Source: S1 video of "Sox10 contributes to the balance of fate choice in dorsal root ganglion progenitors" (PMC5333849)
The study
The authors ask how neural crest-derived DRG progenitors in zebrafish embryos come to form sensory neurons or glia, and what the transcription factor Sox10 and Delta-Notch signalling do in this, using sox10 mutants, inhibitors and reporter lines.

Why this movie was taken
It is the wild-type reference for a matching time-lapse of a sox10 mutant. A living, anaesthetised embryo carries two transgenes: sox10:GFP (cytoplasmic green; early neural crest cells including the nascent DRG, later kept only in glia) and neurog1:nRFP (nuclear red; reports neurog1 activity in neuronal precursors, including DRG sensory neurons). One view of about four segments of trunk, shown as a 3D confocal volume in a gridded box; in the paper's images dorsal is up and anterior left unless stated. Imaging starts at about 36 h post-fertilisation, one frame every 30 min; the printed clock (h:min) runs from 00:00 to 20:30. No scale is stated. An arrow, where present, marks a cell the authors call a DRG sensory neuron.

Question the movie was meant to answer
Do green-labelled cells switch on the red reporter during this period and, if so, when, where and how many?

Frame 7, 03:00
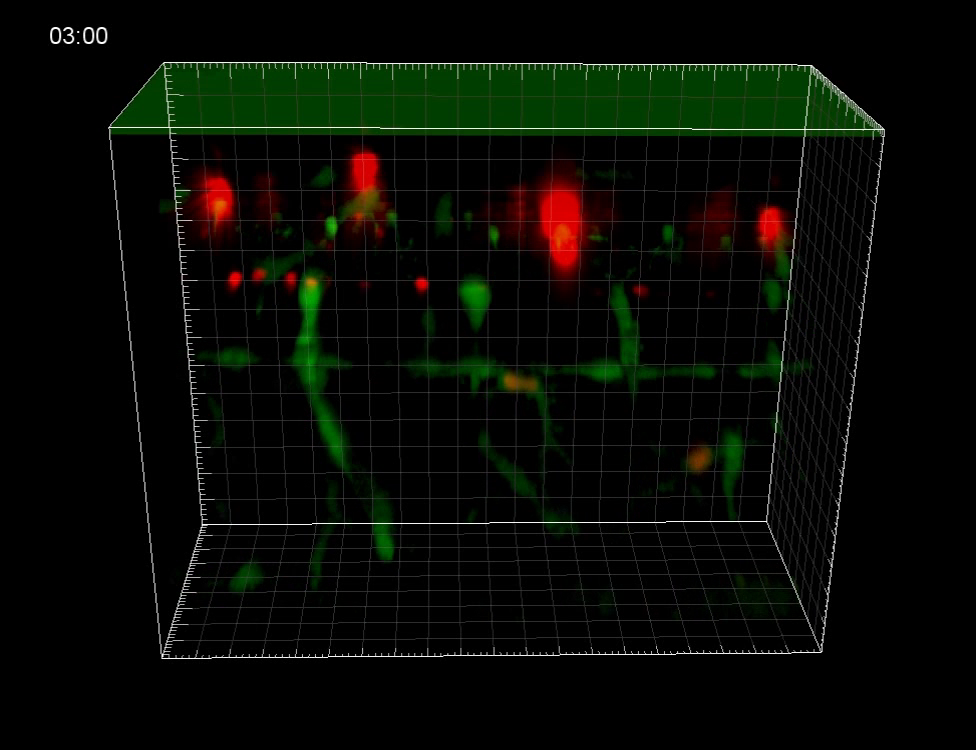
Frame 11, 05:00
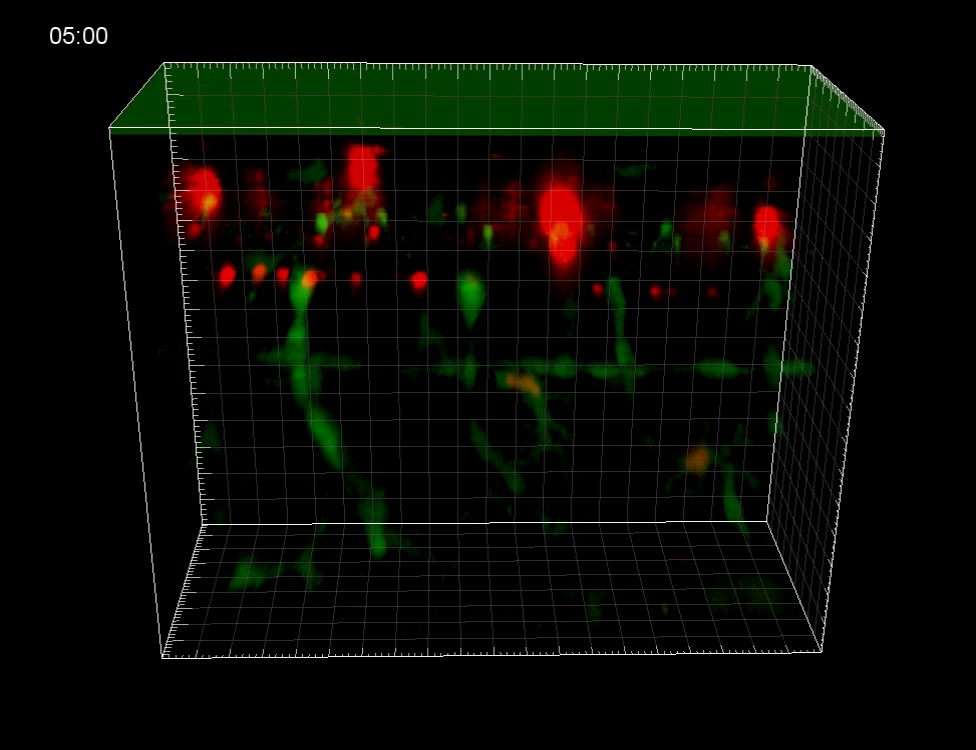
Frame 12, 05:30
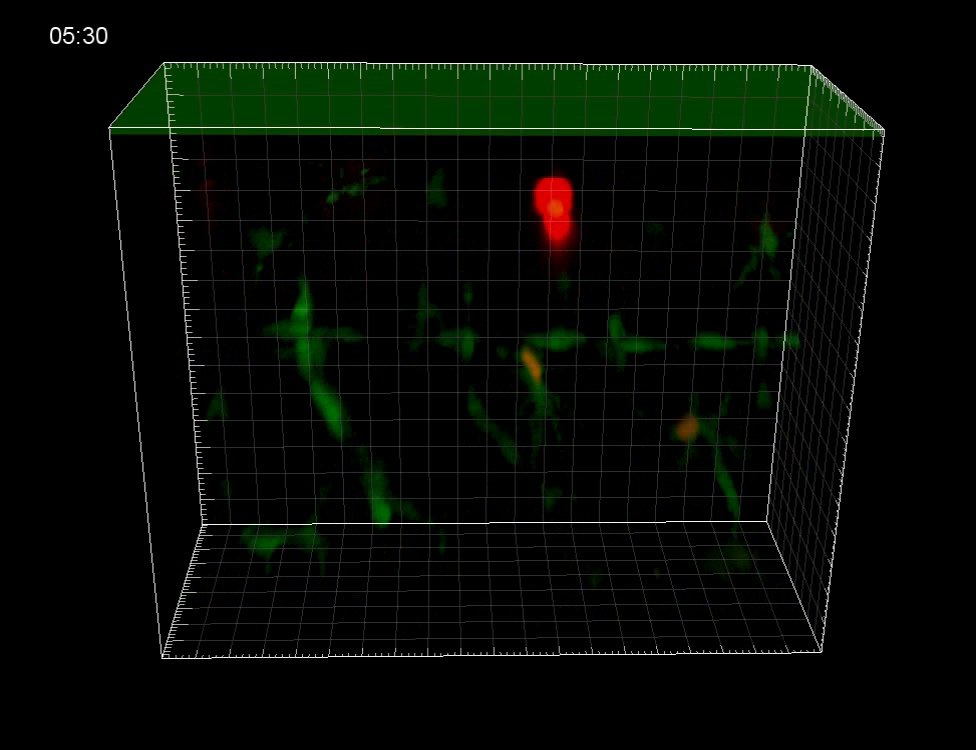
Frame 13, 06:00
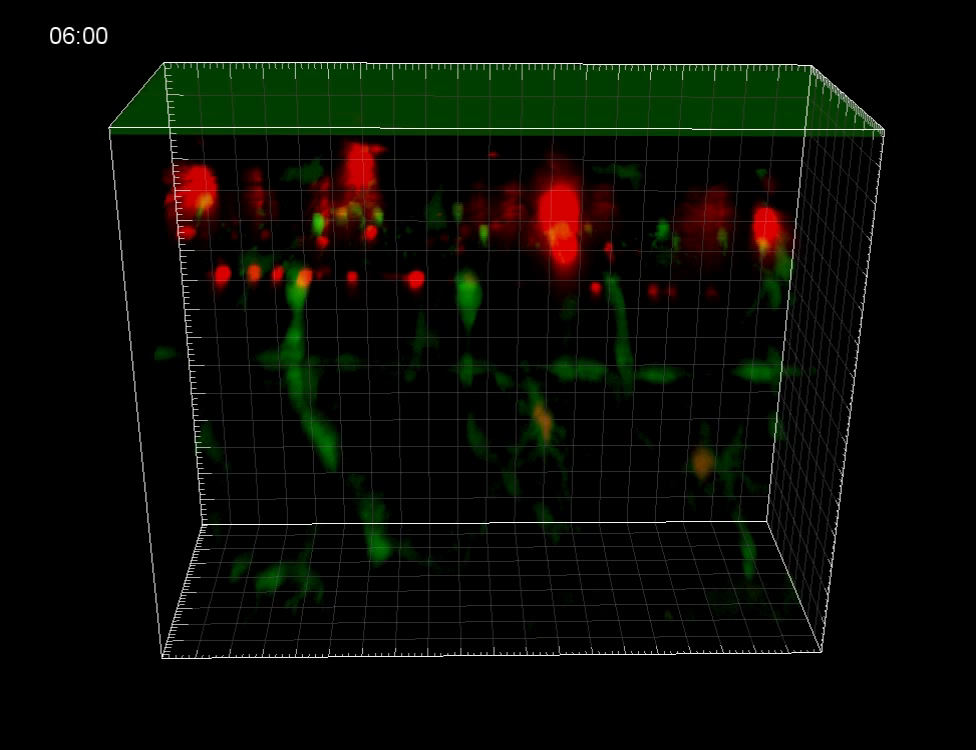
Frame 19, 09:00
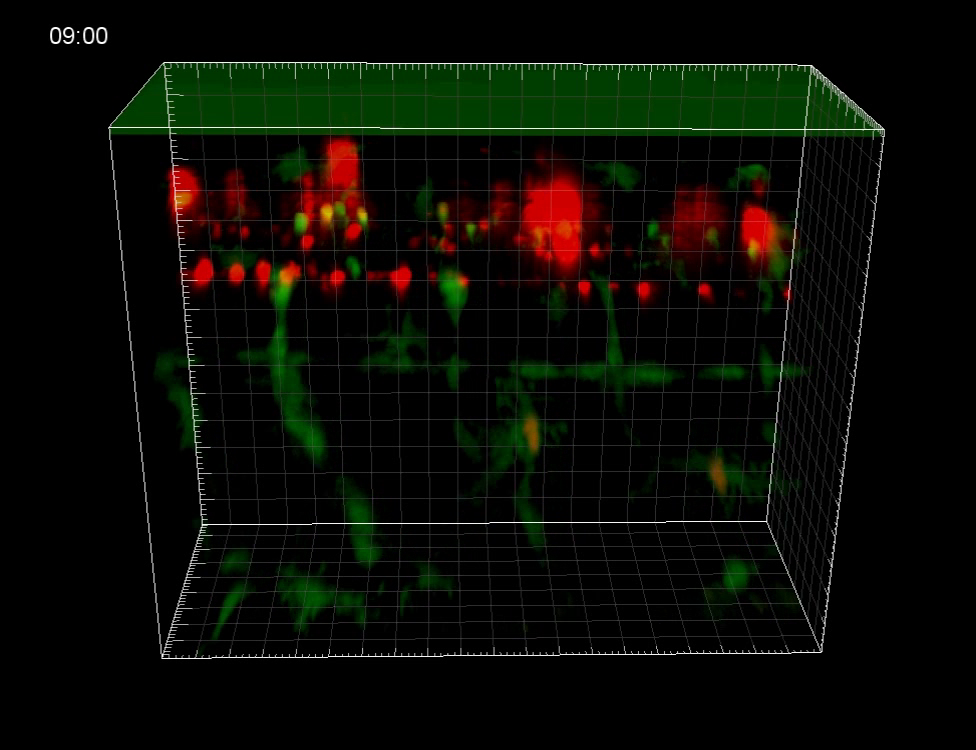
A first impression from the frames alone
Small GFP-positive cells in the dorsal cord gain neurog1 reporter hours before the DRG does. Seen in frames: at 00:00-00:30 there is at most one discrete GFP spot here, without clear nRFP. By 03:00-05:00 several spots are present and some carry both signals. By about 07:00 an arc of roughly four discrete dual-signal cells has formed, with another group dorsal to the second ganglion, and they persist while nRFP rises around them. The notes count GFP-to-nRFP switches only at DRG level and leave these cells unexplained. Inference: this could be a dorsal cord interneuron population in which the sox10 transgene is active (real or ectopic), late crest-derived cells lodged near the cord, or small GFP cells overlapping separate nRFP nuclei in projection. If the cells are real double-positives, sox10:GFP plus nRFP is not specific to DRG neurogenesis in this line.

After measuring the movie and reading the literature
Spinal interneurons, not ganglion cells, turn double-coloured early
In the wild-type movie three of six followed green cells inside the spinal cord acquire the red neuron marker about 3 to 12 hours before the marked sensory ganglion does, and they are most likely ordinary spinal interneurons in which this sox10 transgene is already known to be active.

What the stacks cannot give comes first: there are no optical sections, so a red nucleus inside a green cell is inferred from projections.

In the wild-type movie I followed six small green cells in the dorsal spinal cord. Three gain a red nucleus of their own: one by 04:00, one between 05:00 and 06:30, one only by 10:30-11:30. Three do not; they lie in red haze or beside a separate red nucleus. The first reader's arc of four dual cells is therefore two. I tested this by displacing the same tracks by 8-30 pixels within the same crowded region. The first two cells are concentric with red in 5 of 5 frames, and the second and third in 4 of 5 later frames; displaced tracks do as well in under 1% of draws. Against it, the first cell loses its match later, probably to a neighbour's nucleus, and its red appeared when its green was still weak.

Bleed-through is unlikely: a bright green ganglion has almost no red early. The arrowed ganglion neuron gains its nucleus at about 14:30-16:00, so the first two cord cells lead it by roughly 8-12 hours and the third by 3-5. These are detection times, with one ganglion cell as reference, while red rises everywhere.

In the one mutant movie two of three followed cells pass the same test and one fails. One of these has a round soma and a long ventral axon, the shape of a spinal interneuron, and already carries some red in the first frame. Its red is still rising after the axon exists, so red onset there is not the birth of the neuron.

The paper's Fig 3 shows the same row of axon-bearing green neurons in the Elav1/Hu-positive cord at 36 hpf, in wild type and both mutants. S2 Fig prints yellow cord cells from these movies. The text I read discusses only ganglia. S4 Fig shows sox10 mRNA in the ventral cord at 48 hpf, with no obvious dorsal row, which hints that the dorsal green is transgene activity alone; that is not a test. Dutton and colleagues reported sox10:GFP in CNS interneurons in 2008.

What remains new is small: five of nine hand-picked cells in two embryos also carry the neurog1 reporter. Interneuron class, order of the reporters, endogenous sox10 and dependence on Sox10 are untested. The practical lesson, that green plus red needs anatomical position to mean a ganglion neuron, does not disturb the paper. Optical sections with sox10 in situ and pax2a would settle it.

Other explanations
1. Overlap of GFP cells with separate red nuclei in projection. Best reading for A, C, F, M3 (4 of 9). Against for B, D, E, M1, M2: concentric over many frames, rarely matched by displaced tracks. For: B later loses concentricity; no optical sections. About 0.15 as explanation of all nine.
2. Bleed-through. Against: bright GFP ganglion and early M2 have almost no red; red-only nuclei have no green; M2 red rises at constant displayed green. About 0.02.
3. Late crest cells by the cord. Against: position within the Elav+ cord and ventral axons in Fig 3, also in m618. About 0.04.
4. Rohon-Beard neurons. The large, far-dorsal red bodies are the likelier candidates; A-F are smaller and more ventral. Dutton does list some GFP in Rohon-Beard cells. About 0.05.
5. Oligodendrocyte precursors. S4 Fig shows sox10+ precursors already at 48 hpf, but in the ventral cord; Dutton sees GFP in oligodendrocytes from 72 hpf, ventral first. Wrong level for these dorsal cells with axons. About 0.02.
6. Changing display, depth or reporter maturation. Limits all onset times, not coexistence.

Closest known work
PMC2601039 (Dutton 2008; opened), nearest: same promoter family; 'CNS interneurons' GFP+ in 89.5% and 77.1% of scored embryos (n=38, 35) for the -1252 and -521 constructs; neural-tube GFP in germline lines; interneurons at 48 hpf, lasting 4 days. Left as new: only that 3 of 6 WT and 2 of 3 mutant followed cells also carry neurog1:nRFP, at different detection times.
PMC5333849 (source; opened): prints the cells, does not describe them as double-positive in the text read.
PMC3601810 (opened for passages): same two transgenes, in the olfactory system; no cord statement retrieved.
PMC3438120 (opened for passages): zebrafish DRG growth; no relevant cord statement found.
PMC3123366 (abstract only): another transgene labelling CoPA interneurons serendipitously.
neurog1 reporters in cord neurons: known to me from memory, not checked.

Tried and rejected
Automated counting of GFP spots is not used: it picks up axon fragments, grid and haze (65-105 'spots' in the mutant), and scored only 0-3 doubles per WT frame and 0-7 in the mutant; taken literally it speaks against a common double-positive state. Peak detection in a check included box edges. A fixed-box check of ganglion red missed the moving cell; a check replaced it by eye. My earlier wording that red follows green and is independent of Sox10 is withdrawn: B contradicts a general order, M1 starts red, and one mutant embryo carrying baz1, which retains transcriptional activity at neurog1 by the paper's Fig 8 caption, cannot show independence. The mutant's larger number of GFP cord cells at time zero was not pursued, since Fig 3A shows a full row in WT at 36 hpf. Mutant frames 2 and 15 jump; M1/M2 values there are ignored.

